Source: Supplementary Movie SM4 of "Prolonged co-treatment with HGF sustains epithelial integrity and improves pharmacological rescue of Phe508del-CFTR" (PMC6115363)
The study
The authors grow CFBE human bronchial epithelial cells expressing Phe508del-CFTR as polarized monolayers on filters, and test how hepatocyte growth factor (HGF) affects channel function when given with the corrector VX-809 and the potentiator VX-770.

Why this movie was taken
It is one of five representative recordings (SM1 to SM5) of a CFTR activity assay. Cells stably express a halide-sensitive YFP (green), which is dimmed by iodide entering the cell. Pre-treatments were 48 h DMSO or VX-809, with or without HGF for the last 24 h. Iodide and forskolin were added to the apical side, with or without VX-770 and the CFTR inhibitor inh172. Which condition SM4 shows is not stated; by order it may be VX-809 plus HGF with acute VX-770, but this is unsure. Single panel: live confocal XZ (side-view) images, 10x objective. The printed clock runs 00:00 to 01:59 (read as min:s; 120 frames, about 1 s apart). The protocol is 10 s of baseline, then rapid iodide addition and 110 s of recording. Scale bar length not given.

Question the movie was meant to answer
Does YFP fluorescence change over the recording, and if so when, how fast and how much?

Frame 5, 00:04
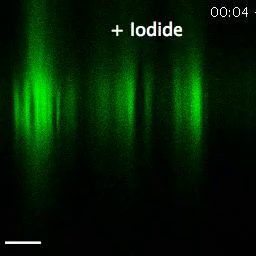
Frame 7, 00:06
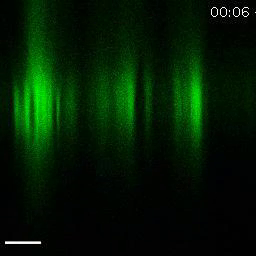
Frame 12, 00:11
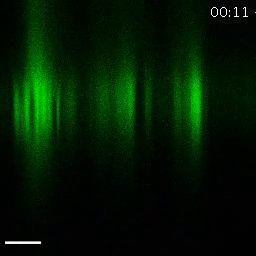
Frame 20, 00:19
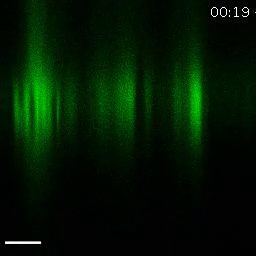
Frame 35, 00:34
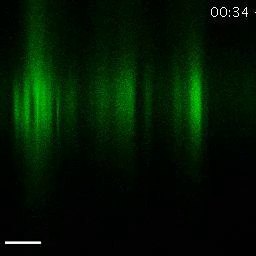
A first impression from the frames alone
Cells in one sheet take up iodide on different timetables, and the strong single cell lags far behind its own neighbour. Frames and notes: by 00:11 the weaker neighbour keeps about 78% of its YFP and the brightest group about 82%, while the single cell keeps about 93%. The single cell starts dimmer than the brightest group but is about as bright, or brighter, from roughly 00:20 on. Both cell types were imaged together, so dose, mixing and laser power should be shared. Known: micromolar YFP cannot buffer millimolar iodide, and here a strong expressor is slow while another strong group is fast, so reporter level alone does not explain the lag. Inference: functional surface Phe508del-CFTR, the chloride available for exchange, or cell volume differs between cells. Correctors with HGF might then act through a subset of strongly responding cells, which a sheet average would hide. Blur between neighbours should reduce such differences, so the real spread may be larger.

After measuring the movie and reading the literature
Neighbouring cells take up iodide at different speeds
In one sheet of airway cells given CFTR-rescuing treatment, one bright cell-like column took up iodide three to six times more slowly than the column beside it, a real difference that the paper averages away, but the only such step among nine neighbouring pairs and consistent with ordinary cell-to-cell variation.

The cells in this sheet do not all dim together, but the difference is narrower than the first report implied. In SM4, which the supplement names as VX-809 plus HGF with acute forskolin and VX-770, a strong cell-like column keeps about 94-96% of its YFP at frames 10-14. The columns touching it keep about 75% and the brightest peak about 83%. The lag to its neighbour is 4.3-fold over nine frames, 6-fold after conversion to iodide and 3.2-fold over fifteen frames. It is the only one of nine adjacent pairs to differ by threefold or more; the other eight are within 1.9-fold. Drift, clipping, repeated frames, depth and neighbour bleed do not explain it. The column passes the bright-group mean, but never the brightest peak.

The cause is untested. No mock addition, surface stain, same-cell inhibitor or cell height is available. Unequal working CFTR per volume is the simplest reading: absolute spread of early slopes, noise removed, is 0.45 %/s in SM4, 0.23 in SM3, 0.19 in SM2, and only 0.08 and 0.07 in DMSO and inh172. But relative spread goes the other way, largest with inh172 (1.07), and late spread with inh172 still exceeds noise. Larger flux would magnify differences in cell size just as well. Part of SM2's spread comes from a column near the display ceiling.

The proposal that HGF acts through a subset of strong responders is not supported here. All ten SM4 columns dimmed, and nine are faster than every SM3 column except one very dim one; with that one counted, eight. At the same mean quench, relative spread is alike with HGF (0.33) and without (0.36), so I withdraw my earlier remark that HGF narrowed it. These are single fields on different filters, so nothing general about HGF follows.

The paper measured at least 30 individual cells per filter, but Figs 2 and 4, which show this assay, plot only means with SEM. Figs 1 and 3 and the supplement show no cell-level rates; Figs 5-7 concern other assays by caption and were not opened. The nearest opened work is the 16HBE14o- study of high- and low-CFTR subpopulations, with an image-based HEK assay reporting large cell-level spread. What remains new is one measured example in a polarized sheet. Plotting per-cell rates from the authors' existing recordings would settle how common it is.

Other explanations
(a) Surface-to-volume: a taller or larger cell loads more slowly with equal channels; about 20%. Axial blur (z FWHM 44-83 px) hides cell height, so the lack of z-width vs rate correlation (rho -0.05, n=10) is no real test. (b) Different starting chloride, driving force or basolateral exit; about 8%; untested. (c) Local access, such as mucus or a covering cell; about 8%. Shared fluid and a sharp step argue against uneven mixing, not against a covered cell; untested. (d) Optical artefact (clipping, drift, bleed, non-linearity); about 2%: tested and fails to explain the lag. (e) Unquenchable signal: cannot be the whole cause, as the single column still falls to the end; a partial contribution is possible because it ends higher than its neighbours (0.67 vs 0.52-0.54). (f) Gap-junction sharing would reduce steps; not tested, and 8 of 9 adjacent pairs are within 1.9-fold, so coupling elsewhere is not excluded.

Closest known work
Nearest opened: PMC10238858 (first 12,000 characters): the 16HBE14o- bronchial line contains subpopulations with stably higher and lower CFTR. Same: CFTR heterogeneity hidden in an immortalised bronchial line. Differs: endogenous CFTR, RNA/protein in clones, no live per-cell flux, no HGF. PMC7864054 (opened): image-based CFTR assay in HEK293; individual-cell membrane-proximity values are very heterogeneous, much of it between plates. Same: cell-level spread in a YFP/CFTR assay. Differs: transient YFP-CFTR fusion, no polarized sheet. Abstracts only: PMC4596302, PMC7650549, iodide-YFP gap-junction assays. Keyword-opened, no heterogeneity statement found: PMC1599725, PMC7259668; PMC10889535 uses the CFBE HS-YFP assay in wells. Left as new: one measured example of unequal iodide loading between adjacent columns of a polarized Phe508del-CFBE sheet.

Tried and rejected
Clipping, drift, bleed, depth effect and reporter brightness as causes of the lag. A steep cell-by-cell mosaic: rejected, 1 of 9 adjacent pairs. Narrower relative spread with HGF: rejected after matching mean quench, 0.33 vs 0.36. "Spread vanishes with inh172": rejected as worded, since late-quench spread remains above noise. SM2's brightest column looks slow but lies near the display ceiling (row mean about 230), so SM2's spread is partly unreliable; without it the slope SD is 0.17 instead of 0.21. SM3 slopes over 8 frames were noisy and spread from -0.35 to 1.46; my first comparison used only the bright columns, now replaced by all ten over 15 frames. Free exponential fits hit bounds and were not used. First depth analysis failed, redone in a check.

